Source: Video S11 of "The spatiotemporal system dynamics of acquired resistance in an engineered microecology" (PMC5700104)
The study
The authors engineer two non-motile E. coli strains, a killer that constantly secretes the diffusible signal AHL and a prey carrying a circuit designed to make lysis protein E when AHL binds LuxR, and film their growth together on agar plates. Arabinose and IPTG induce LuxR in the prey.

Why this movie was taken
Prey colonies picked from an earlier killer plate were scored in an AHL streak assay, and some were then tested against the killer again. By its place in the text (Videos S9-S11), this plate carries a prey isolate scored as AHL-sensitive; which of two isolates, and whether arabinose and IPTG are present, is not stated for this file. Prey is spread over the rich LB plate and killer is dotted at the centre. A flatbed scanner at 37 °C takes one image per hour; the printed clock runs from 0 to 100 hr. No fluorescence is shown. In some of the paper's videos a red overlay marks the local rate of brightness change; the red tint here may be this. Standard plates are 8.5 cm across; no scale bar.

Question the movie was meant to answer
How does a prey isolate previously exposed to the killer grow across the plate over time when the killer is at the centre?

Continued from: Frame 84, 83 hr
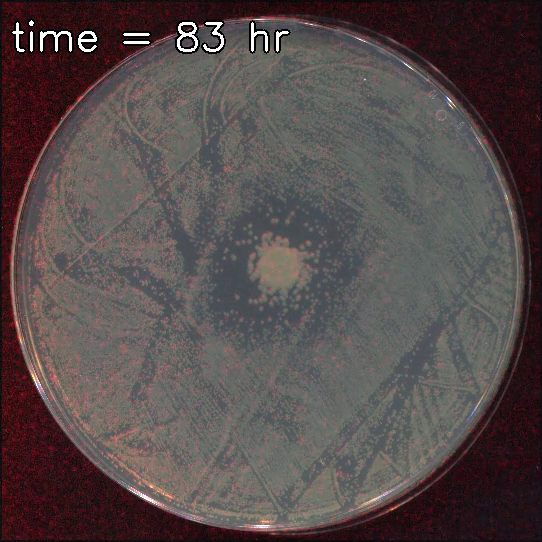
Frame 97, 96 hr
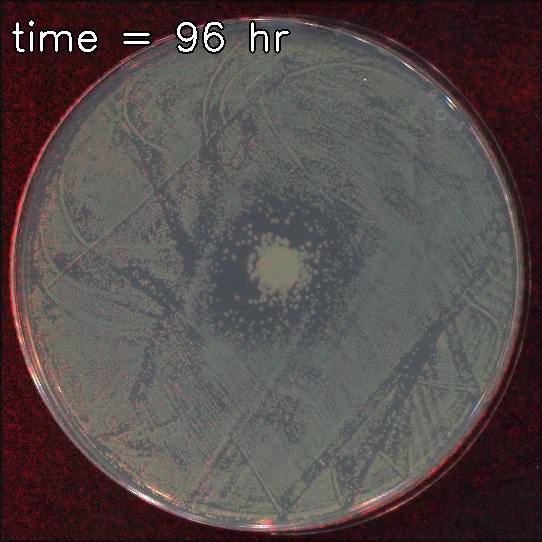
Neither strain visibly spreads or lyses between 83 and 96 hr, so the plate remains a starved community holding the pattern set in the first day. The prey margin stays at about 1.1-1.3 cm, the gap's colonies keep their places and widths, and the lanes stay open. Any further brightening is now no larger than the scan-to-scan fluctuation in most of the lawn. This stillness does not show that the cells are alive, since dead but intact cells would scatter light too.

The tint over the lawn and killer drop seen at 83 hr is largely gone by 85 hr, as brightness over cells and bare agar falls back together, so it was a fluctuation. A brief return near 90 hr is strongest on the rim and outside the dish, so it is not growth.

As a near-final outcome, this isolate was still excluded near the killer, consistent with its AHL-sensitive score, but exclusion was incomplete. The gap colonies could be surviving prey, displaced killers near the drop, or both; only re-picking and retesting them could separate heritable resistance from temporary escape or stray killers.

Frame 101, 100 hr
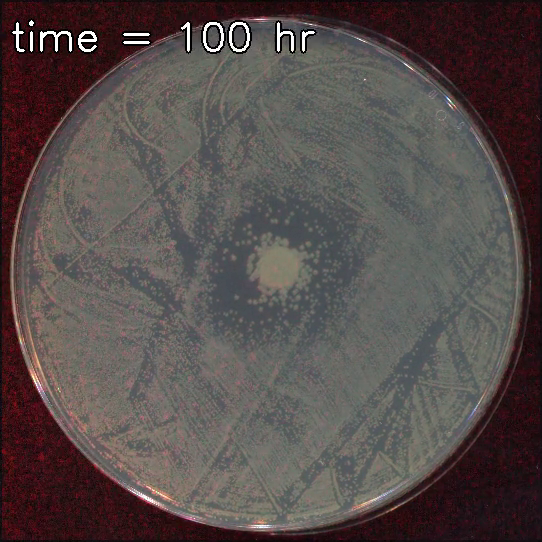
Neither strain visibly grows, spreads or lyses between 96 and 100 hr, so the film ends with the starved pattern still in place. The prey margin remains about 1.1-1.3 cm from the centre, the gap's colonies keep their positions and sizes, and the distant lanes stay open. Faint tint returns over parts of the lawn and the killer drop at 100 hr, but with no infilling, and after similar flickers that faded, it is not evidence of renewed division.

The outcome was probably set by an early race. Sparse prey near the killer was probably lysed by AHL-induced E while still growing, whereas distant prey built a dense lawn and then slowed, probably as nutrients ran out. The gap colonies suggest that some prey escaped, that some killer cells strayed, or both. Other plates of this study help with cause: AHL dotted alone on fresh prey leaves a gap (Video S2), and on another killer plate prey grows right up to the drop (Video S10). Competition with a killer colony alone is therefore a poor explanation, but a dot of cells making no AHL on this same isolate would be the direct test.

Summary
Two non-motile E. coli populations interact through AHL, which killer cells secrete and which should make nearby prey produce lysis protein E. Killer cells form a visible central spot by 6-8 hr. Prey starts sparser and becomes a widespread lawn by 12 hr, except around the killer, where no lawn ever forms. AHL probably reached these prey cells while they were few, and E burst them as they grew; lysis itself is not resolved. Late-growing prey at the margin narrows the gap from 1.5-2 cm to about 1.1-1.3 cm in radius by 20-21 hr. Colonies come up inside it from about 15 hr beside the drop to 19-20 hr in mid-gap. The lawn brightens fastest at 17-18 hr and then slows gradually, earliest beside part of the gap, to about a fifth of its peak rate by 30 hr, probably through starvation. No part of the lawn visibly thins. The layout then holds to 100 hr, although the lawn, the gap colonies and most of all the killer drop keep brightening slowly: early killing probably set the pattern, and starvation and immobility preserve it.

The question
This isolate grows across most of the plate, but its lawn is excluded to about 1.1-1.3 cm from the killer, with scattered colonies arising inside. The movie answers how it grows clearly, apart from the strain identity of those colonies, but answers why only partly. Frames at 12-17 hr show the exclusion, 15-24 hr the margin filling and the gap colonies appearing, and 56 and 100 hr the stable outcome. A roughly circular gap, with prey rising later the nearer it lies to the killer, fits retained AHL sensitivity. Other plates support AHL as the cause: AHL alone clears a gap in fresh prey (Video S2), and a killer drop leaves no gap in another prey lawn (Video S10). They differ in prey or inducers, so an AHL-free dot and unexposed prey run beside this isolate are still needed, and the movie cannot show whether earlier exposure changed sensitivity. The isolate and inducer state are also unstated.

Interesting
1. Colonies inside the gap appear in order outward from the drop, while prey at the margin appears in order inward, so mid-gap fills last. The outer trend fits AHL-delayed prey. The inner one fits killers scattered from the drop better than prey, because AHL should delay prey most beside its source. In Video S2 colonies arise late around and inside the gap with no killer present, so surviving prey is also plausible. Confidence is moderate for the order and low for strain. Two-marker fluorescence, re-picking and AHL retests would decide.

2. No ring of dimming crosses this lawn, although on two other killer plates (Videos S4 and S9) one travels outward at about 40-60 hr. This isolate's dense lawn may respond weakly to AHL, may have starved before AHL arrived, or may have met less AHL. Confidence in its absence is high, in its cause low. An E-promoter reporter and live/dead staining across the lawn would test this.

3. Prey beside part of the gap first grows fastest on the plate, then slows at 22-24 hr before most of the lawn, while still gaining brightness. It may have spent its nutrients in that burst, or AHL-driven E may be offsetting some division. Confidence is low. Comparison with circuit-free prey would separate the two.

